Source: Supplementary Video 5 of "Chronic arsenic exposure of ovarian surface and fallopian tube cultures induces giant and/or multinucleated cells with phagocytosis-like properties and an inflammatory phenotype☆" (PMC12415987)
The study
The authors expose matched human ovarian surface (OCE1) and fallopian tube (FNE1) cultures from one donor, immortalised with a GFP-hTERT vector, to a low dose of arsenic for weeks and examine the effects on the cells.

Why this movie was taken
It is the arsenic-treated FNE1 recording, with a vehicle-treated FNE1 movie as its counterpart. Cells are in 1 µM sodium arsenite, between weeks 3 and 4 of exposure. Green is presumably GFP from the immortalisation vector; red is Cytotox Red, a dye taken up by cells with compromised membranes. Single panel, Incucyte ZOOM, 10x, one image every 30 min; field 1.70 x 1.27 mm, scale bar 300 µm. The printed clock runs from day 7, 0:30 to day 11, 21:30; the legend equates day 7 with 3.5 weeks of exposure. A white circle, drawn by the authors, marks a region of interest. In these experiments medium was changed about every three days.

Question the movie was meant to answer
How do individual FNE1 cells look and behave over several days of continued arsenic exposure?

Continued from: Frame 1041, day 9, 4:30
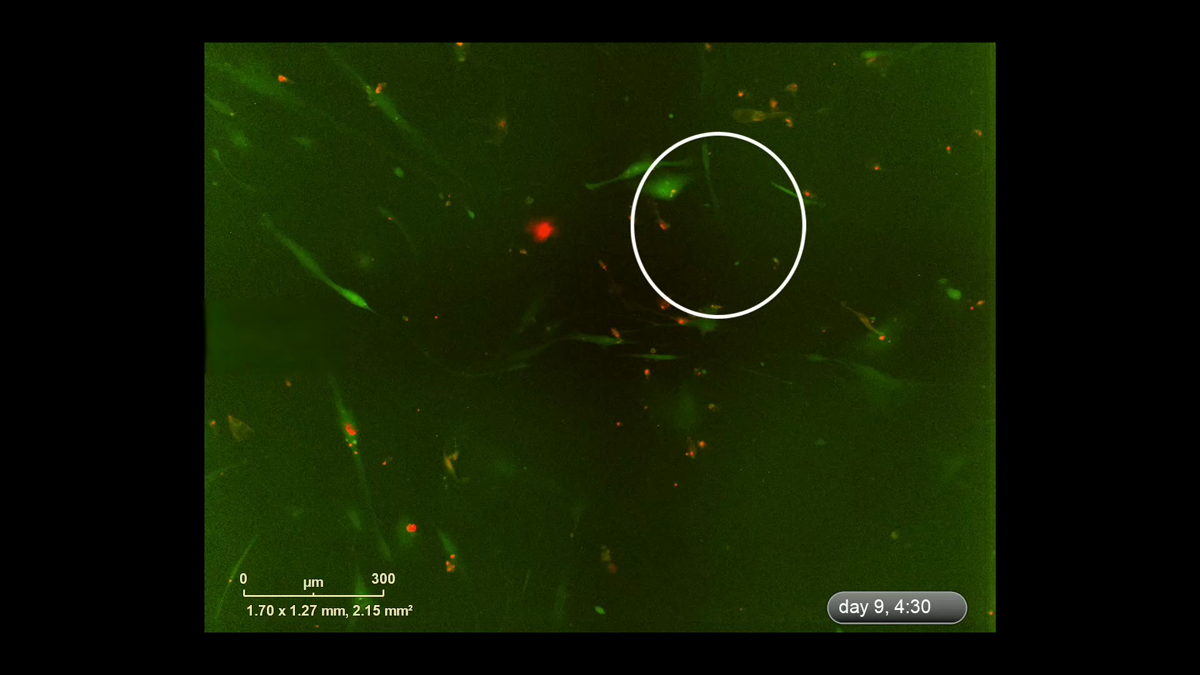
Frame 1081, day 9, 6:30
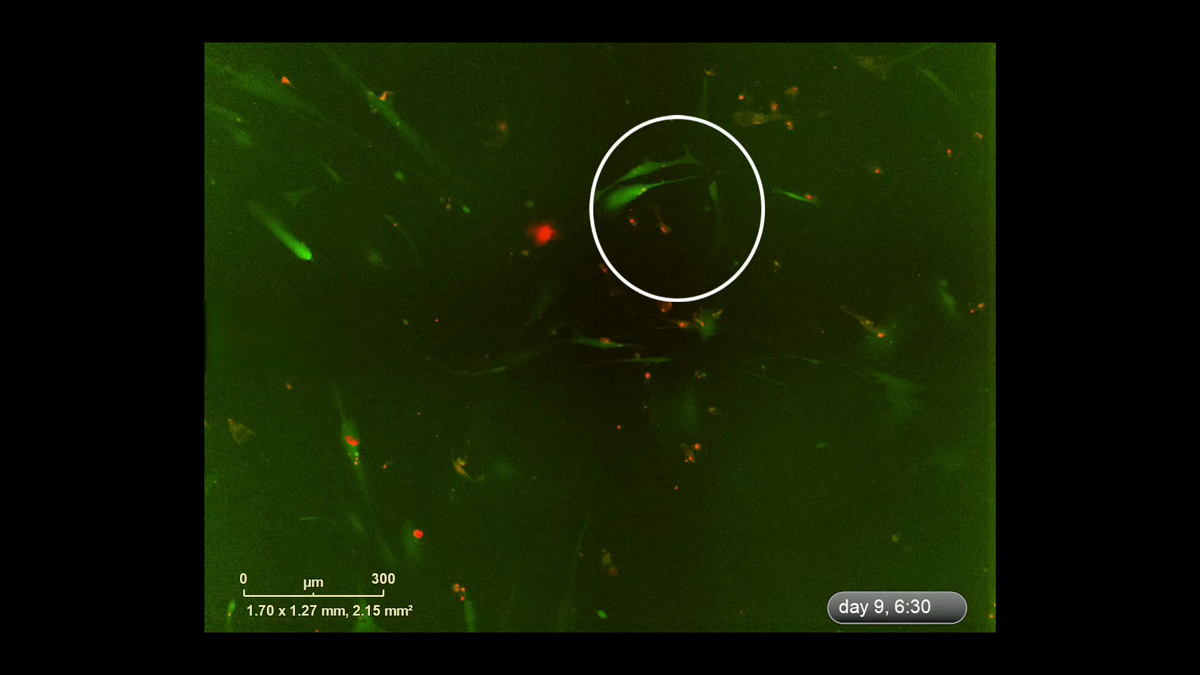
The circled FNE1 cell turns at its neighbour and leaves along that cell's flank, again consistent with contact inhibition or guidance by the neighbour's surface. Its body shifts about 90 µm in 2 h (roughly 45 µm/h), swelling into a blunt front. The far tip stays almost fixed, drawing the rear into a thin tail over 100 µm long. Strong rear adhesions probably resist myosin contraction while actin drives the front. The captured corpse travels with the cell but less far, ending at the base of the tail; surface drag or rearward transport would fit, and engulfment remains unproven. The neighbour stays elongated and sprouts a forked tip on the opposite side.

The long spindle at left shows the opposite phase: its bright rear retracts about 150 µm, accelerating over the interval, while its front advances only about 50 µm, shortening the cell. Gradual adhesion release under contractile tension is likely. Both remain Cytotox-negative hosts, undivided.

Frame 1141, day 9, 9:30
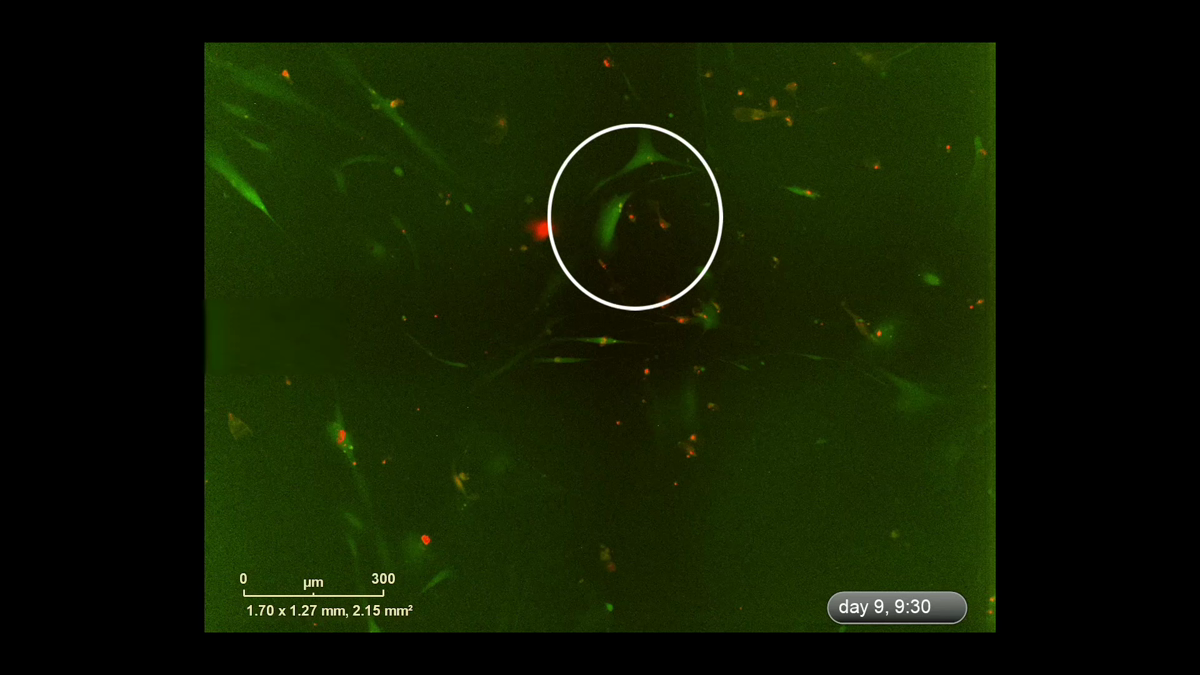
The circled FNE1 cell completes its turn away from the neighbour and slows: its body shifts only about 60 µm in 3 h (roughly 20 µm/h), reoriented so the blunt front points away. Its thin tail does not retract with it. By 8:00 the body has pulled off, leaving a strand beneath the neighbour that persists to 9:30. This supports strong rear adhesion: the tail probably tore or thinned below detection, unlike the earlier recoils, although a still-connected fibre is possible. The captured corpse stays at the cell's rear and moves with it, without Cytotox signal spreading into the host.

The neighbour becomes three-armed, growing a broad protrusion on the side opposite the departing cell, consistent with mutual repulsion.

Others stay motile: the small cell on the circle's far side travels about 170 µm, and the lower mid-field spindle contracts by 7:30, then re-elongates while advancing. No division is evident among these tracked cells.

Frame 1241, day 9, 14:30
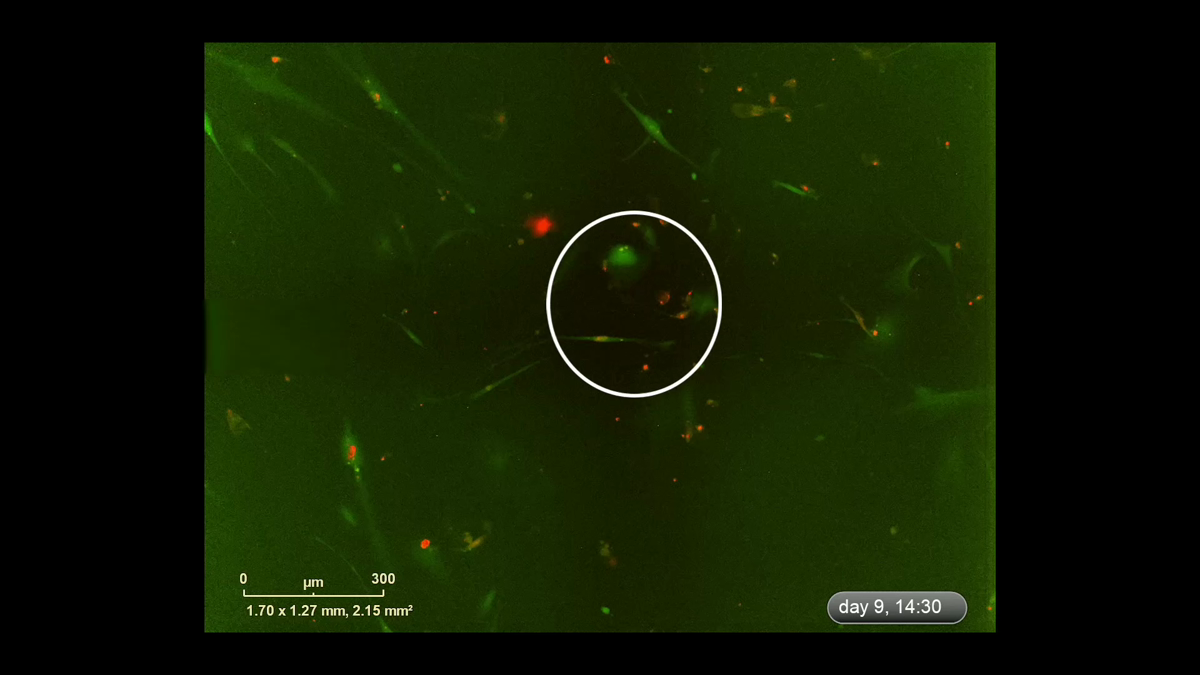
The circled FNE1 cell slows and loses its polarised shape, covering only about 75 µm in 5 h (roughly 15 µm/h). It stretches into a wedge by 12:00, with a pointed rear behind a broad, thin margin. Between 12:30 and 13:30 the rear snaps forward about 70 µm while the front barely advances, leaving a compact, nearly stationary body. Rear adhesions probably release under myosin tension while protrusion stalls. This could be a pause before repolarising, as in earlier compact phases, or early mitotic or stress rounding; how long it lasts, and whether daughters follow, should tell. The captured debris, now two small bodies, keeps to the cell's rear and moves about 90 µm with it; Cytotox signal does not spread.

The former neighbour retracts its broad arm by about 12:30 and moves off as a spindle. A small GFP-positive cell crosses the circled region past stationary corpses, and the lower mid-field spindle carries its debris about 160 µm, so motility persists around the stalled cell.

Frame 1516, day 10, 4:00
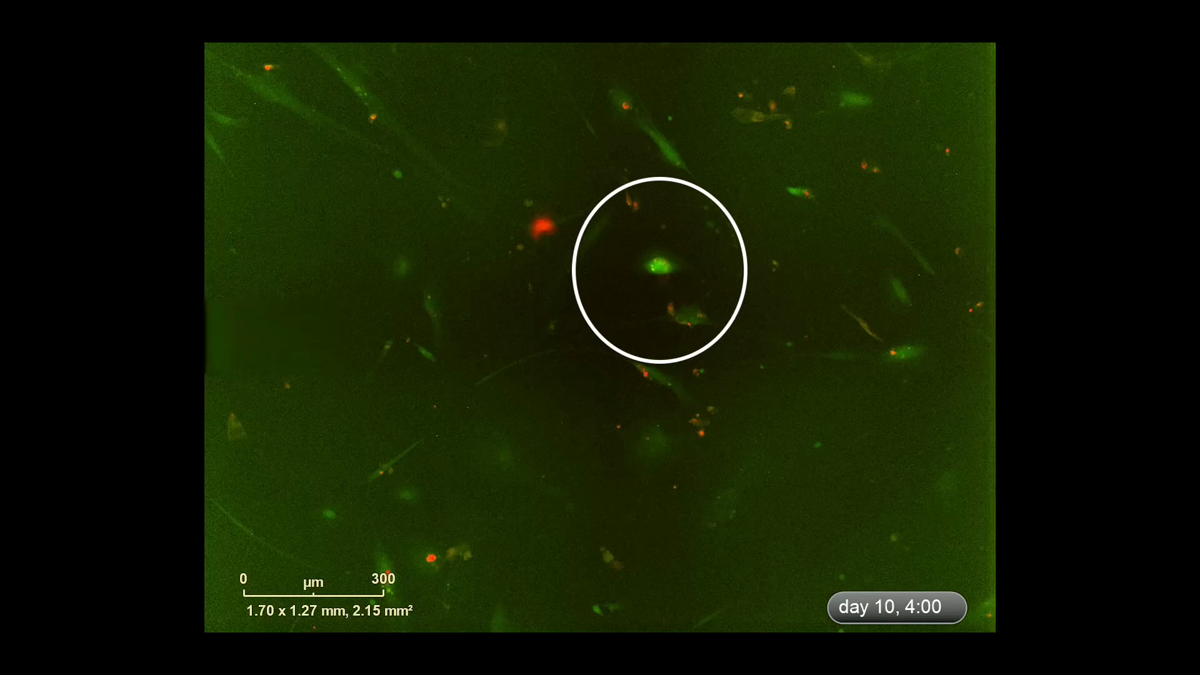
The circled FNE1 cell stays alive and undivided, so its compact phase was a pause rather than mitosis or terminal rounding. It elongates again between 19:00 and 21:00, probably as protrusion and adhesion resume, but creeps only about 10 µm/h until 23:30. It then reaches a Cytotox-positive cluster beside a dim GFP-positive cell and takes cargo from it. A ring-shaped corpse there is still separate at 0:30; at 1:00 it gains GFP signal, by 1:30 it lies over the cell, and when the cell contracts into a small, bright body and moves about 70 µm away by 4:00 the corpse is no longer in the cluster. Several Cytotox-positive spots now sit over the cell, with dim material at its margin, so this is a second capture, inside or on the surface. The retreat could again be contact inhibition. Another piece of debris, at the cell's flank at 15:30, slips around it and is only loosely held.

Cytotox signal does not fill the cell, though it is slower overall than in its day 9 run; whether this is arsenic stress or ordinary variation is unclear.

Other debris-laden survivors keep moving: the lower-left host descends about 270 µm, fastest after 1:30. The spindle below the circled cell advances onto another corpse that was already there.

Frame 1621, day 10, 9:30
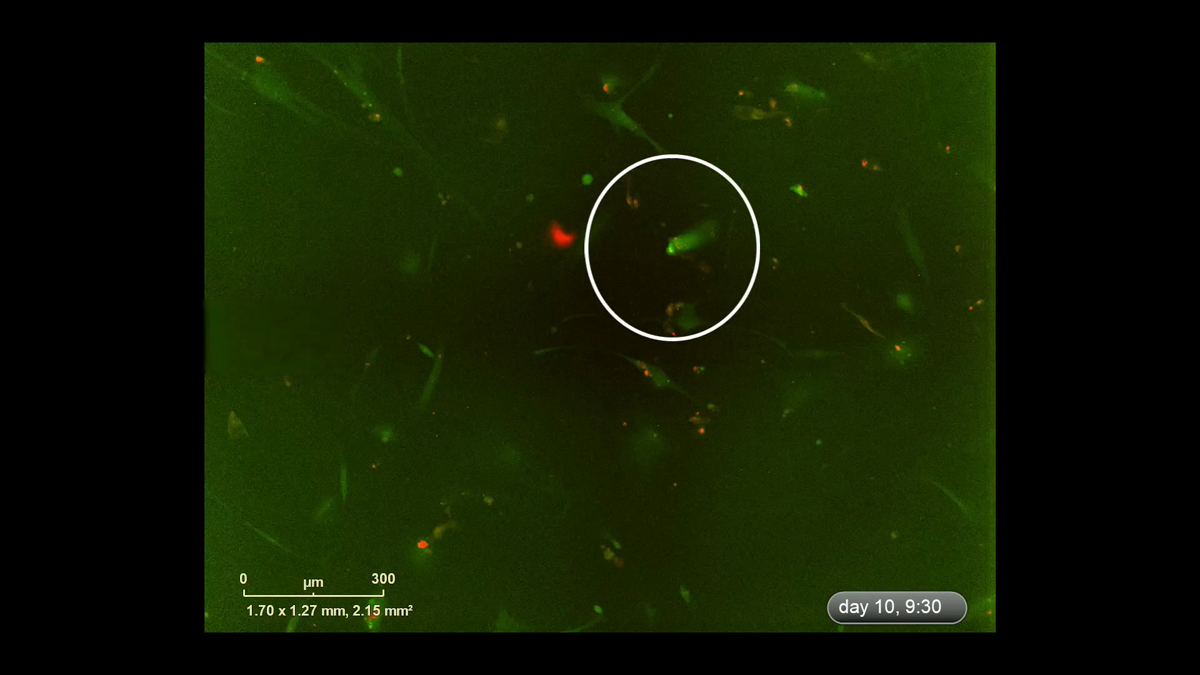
The circled FNE1 cell leaves its compact state by rebuilding a front, then releasing its rear. From 5:00 to 7:30 it elongates without travelling much, with GFP-bright cytoplasm at one end and a thin margin at the other. It then angles that margin away from the corpse cluster, probably through renewed actin protrusion. The rear follows between 8:30 and 9:30, shortening about 60 µm into a bright knob, as adhesion release under myosin tension would do. It remains single and its membrane intact. Dim Cytotox-positive material now lies off its flank and lags behind, so some of its debris may have been loosely held rather than engulfed; brighter specks still travel with it.

The spindle above becomes a three-armed cell beside a dimmer, broader cell that carries a Cytotox-positive body of its own. Outside the circle, a dim spindle is gone at 9:30 and a compact, round GFP-positive cell lies a short way off; rounding for mitosis is the likeliest link, with early death possible. The large Cytotox-positive mass nearby lurches about 90 µm and changes shape between 6:30 and 7:30, suggesting loosely tethered dead material.

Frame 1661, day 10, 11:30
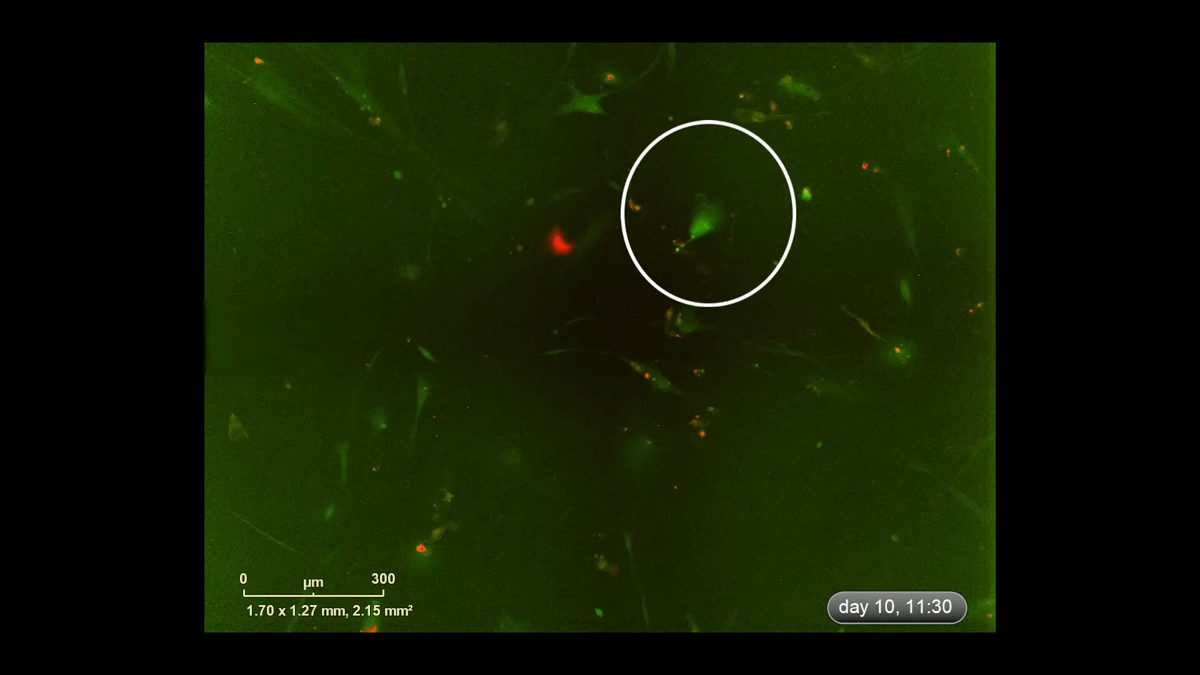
The circled FNE1 cell steers its front while its rear stays stuck. From 10:00 its lamella widens and swings to a new heading, and by 11:00 a thin, ruffle-like rim stands ahead of it, probably fresh actin protrusion. The body advances only about 50 µm in 2 h (roughly 25 µm/h), and the nearly fixed rear is drawn into a narrow tail by 11:30. Several Cytotox-positive pieces that lay over the rear at 10:30 now sit at the tail's tip while the cell moves on. This part of the cargo is being shed, so it was either on the surface or has been expelled.

The round GFP-positive cell outside the circle divides. It is still round at 10:00, elongates by 10:30, and by 11:00 two dim, elongated cells lie in its place; they are almost 100 µm apart at 11:30. Rounding lasted about an hour. Chronic arsenic has therefore not stopped mitosis in every cell of this culture.

The three-armed cell above withdraws its long arm by 11:00 and shifts about 80 µm, while the debris-bearing cell beside it keeps its own corpse. A small debris-bearing cell rounds up, possibly from stress or detachment.

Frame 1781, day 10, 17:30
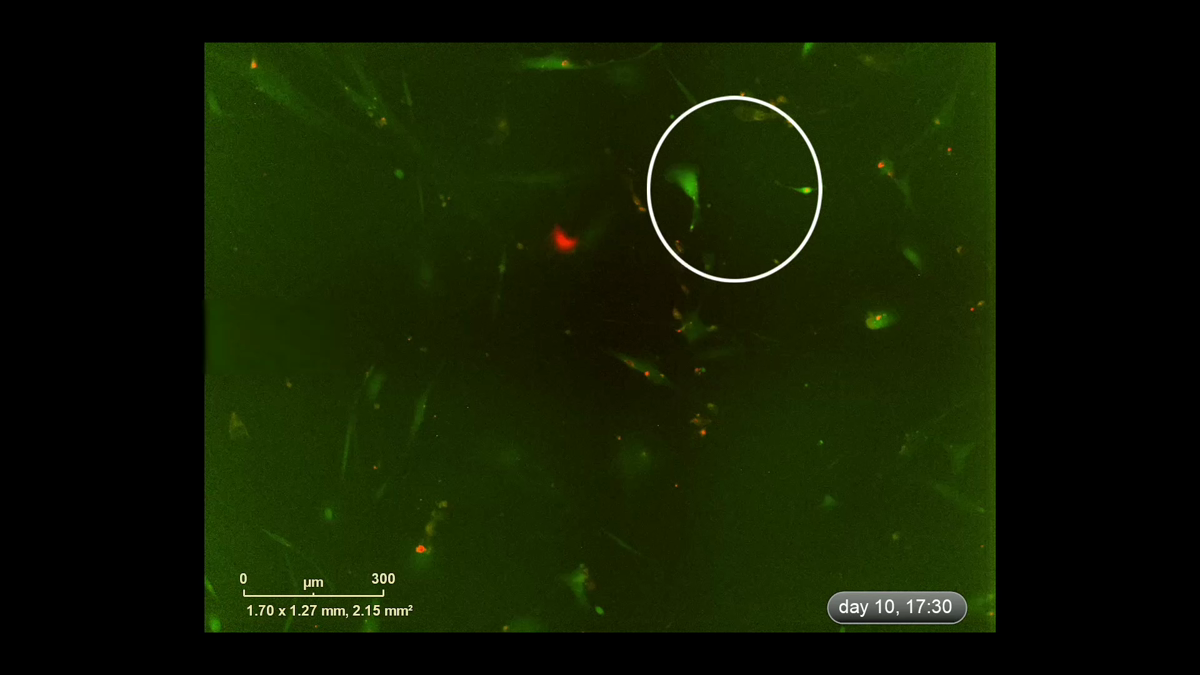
The circled FNE1 cell keeps its front active while its rear stays anchored, so it advances only about 90 µm in 6 h (roughly 15 µm/h). It broadens, then by 15:30 pulls into a teardrop on a thin tail; by 16:30 the tail tip has left the shed debris, which stays put. By 17:30 its lamella bends to a new heading. The small debris-bearing cell at the circle's edge re-spreads from 13:30 into a spindle, so its rounding was reversible.

Outside the circle, a second cell divides. It gathers two corpses against itself by 15:00, is round at 15:30-16:00, and by 17:00 two GFP-positive cells emerge. The corpses stay with one of them, so debris can pass unequally to daughters.

Farther down, two cells become one mass. A spindle with diffuse Cytotox signal through its body shortens from 12:30 into a compact shape, while a GFP-positive cell carrying a bright Cytotox-positive body moves onto it. They touch at 16:00, form a crescent at 16:30 and a single oval by 17:30. Engulfment of a damaged cell by its neighbour, an entosis-like invasion, or tight adhesion would all fit; the spindle's own retraction may mean it was not fully dead.

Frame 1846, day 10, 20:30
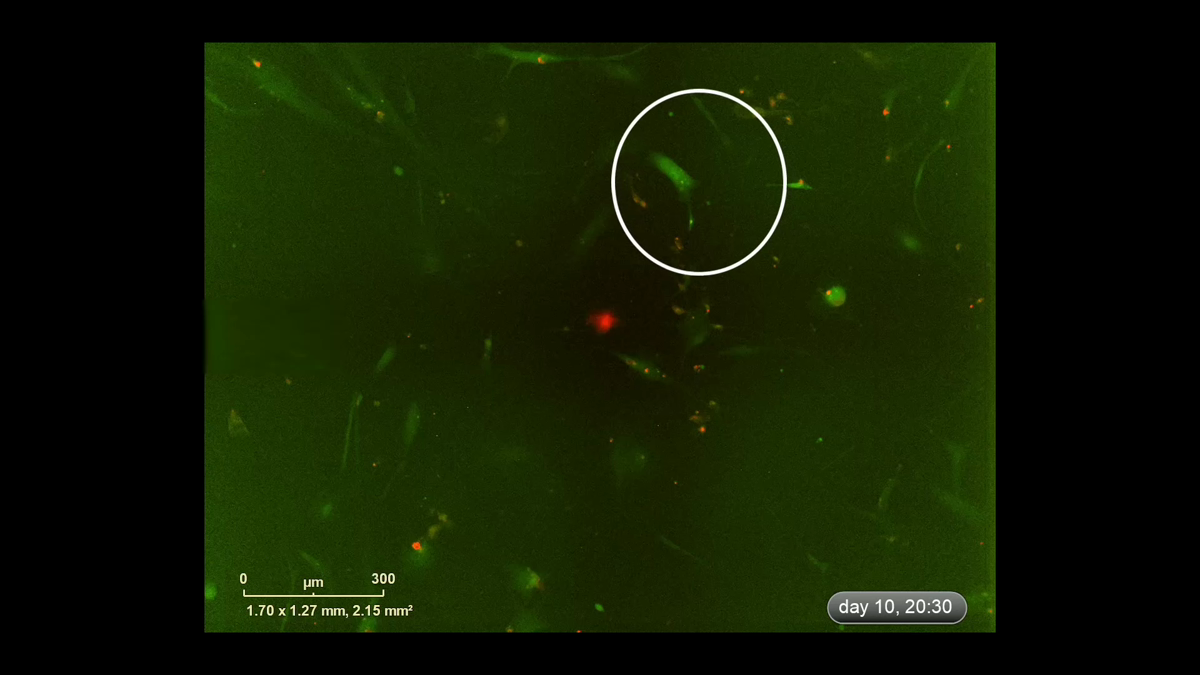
The circled FNE1 cell is still held by its rear: its front pushes on, but the body advances only about 40 µm in 3 h (roughly 13 µm/h) while the tail tip stays put. By 19:30 the tail is drawn thin. From 20:00 the body lengthens and swings away from the tail's axis, leaving a kink where the two meet. Actin protrusion is probably pulling against a rear adhesion that myosin tension has not yet broken. The cell remains GFP-positive and undivided, and no Cytotox signal spreads through it.

Below the circle, the merged pair travels about 105 µm as one unit. A part with diffuse Cytotox signal and a part with mainly GFP can still be told apart within it, so two cells are present, one inside or firmly against the other. The bright Cytotox-positive body moves with them and lies at the margin by 20:30, when the mass looks round. Loss of adhesion after such a merger, mitosis or stress could explain the rounding.

The large Cytotox-positive mass drifts slowly, then jumps about 170 µm after 20:00 while the dim cell beside it stays, suggesting passive movement of dead material coming loose.

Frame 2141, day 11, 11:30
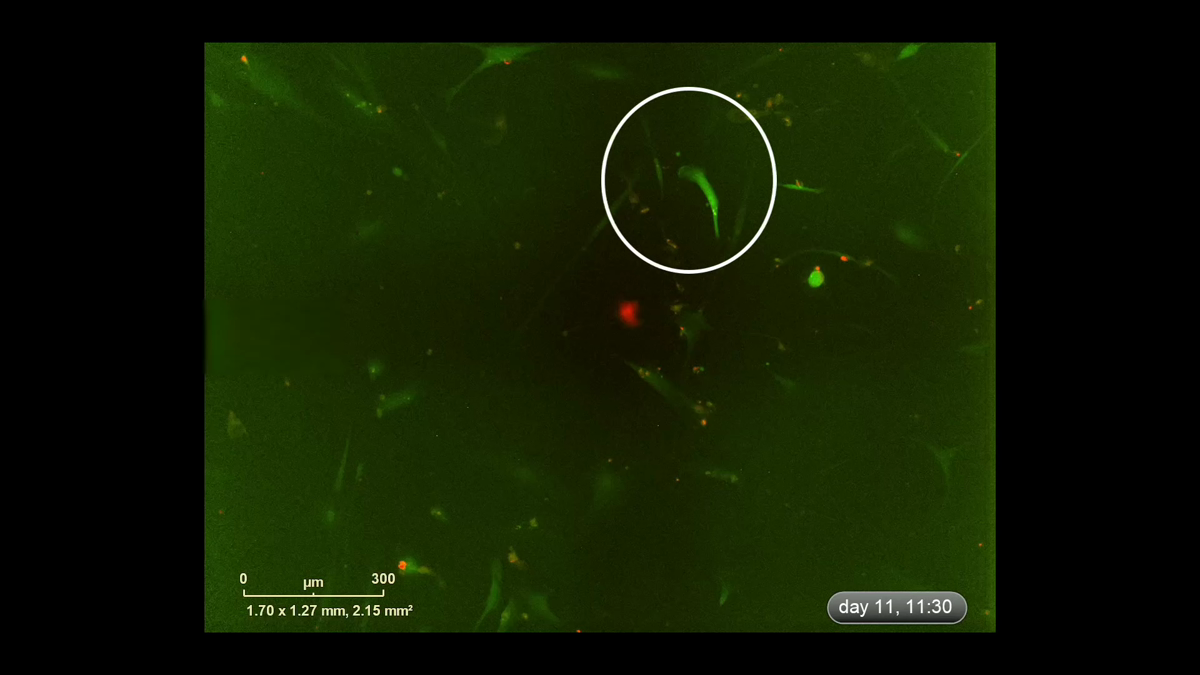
The circled FNE1 cell loses the tug-of-war with its anchored tail and reverses: instead of tearing free, the tail refills with cytoplasm by 23:00 and becomes a broadening front, while the old front narrows to a point by 6:30. That former front then pulls in about 120 µm by 9:00, bringing the body forward, probably by adhesion release under myosin tension. By 11:30 the cell has reversed again, with a bent lamella reaching back and a pointed tail behind. A dim neighbour lies close at 9:00, so contact inhibition could explain the turn. It remains undivided, with a few faint specks but no Cytotox signal filling it.

The rounded mass below, made by the merged pair, stays round or nearly so for all 15 h, too long for normal mitosis. A cell rounded around an engulfed partner, mitotic arrest or slow dying would fit. The bright Cytotox-positive body shifts around its margin, and GFP stays high, so the outer membrane holds.

A debris-laden spindle runs about 280 µm between 4:00 and 9:00, then slows and stretches thinly past this rounded mass. The large Cytotox-positive mass stops moving after 23:00, as passive dead material would once it lodges.

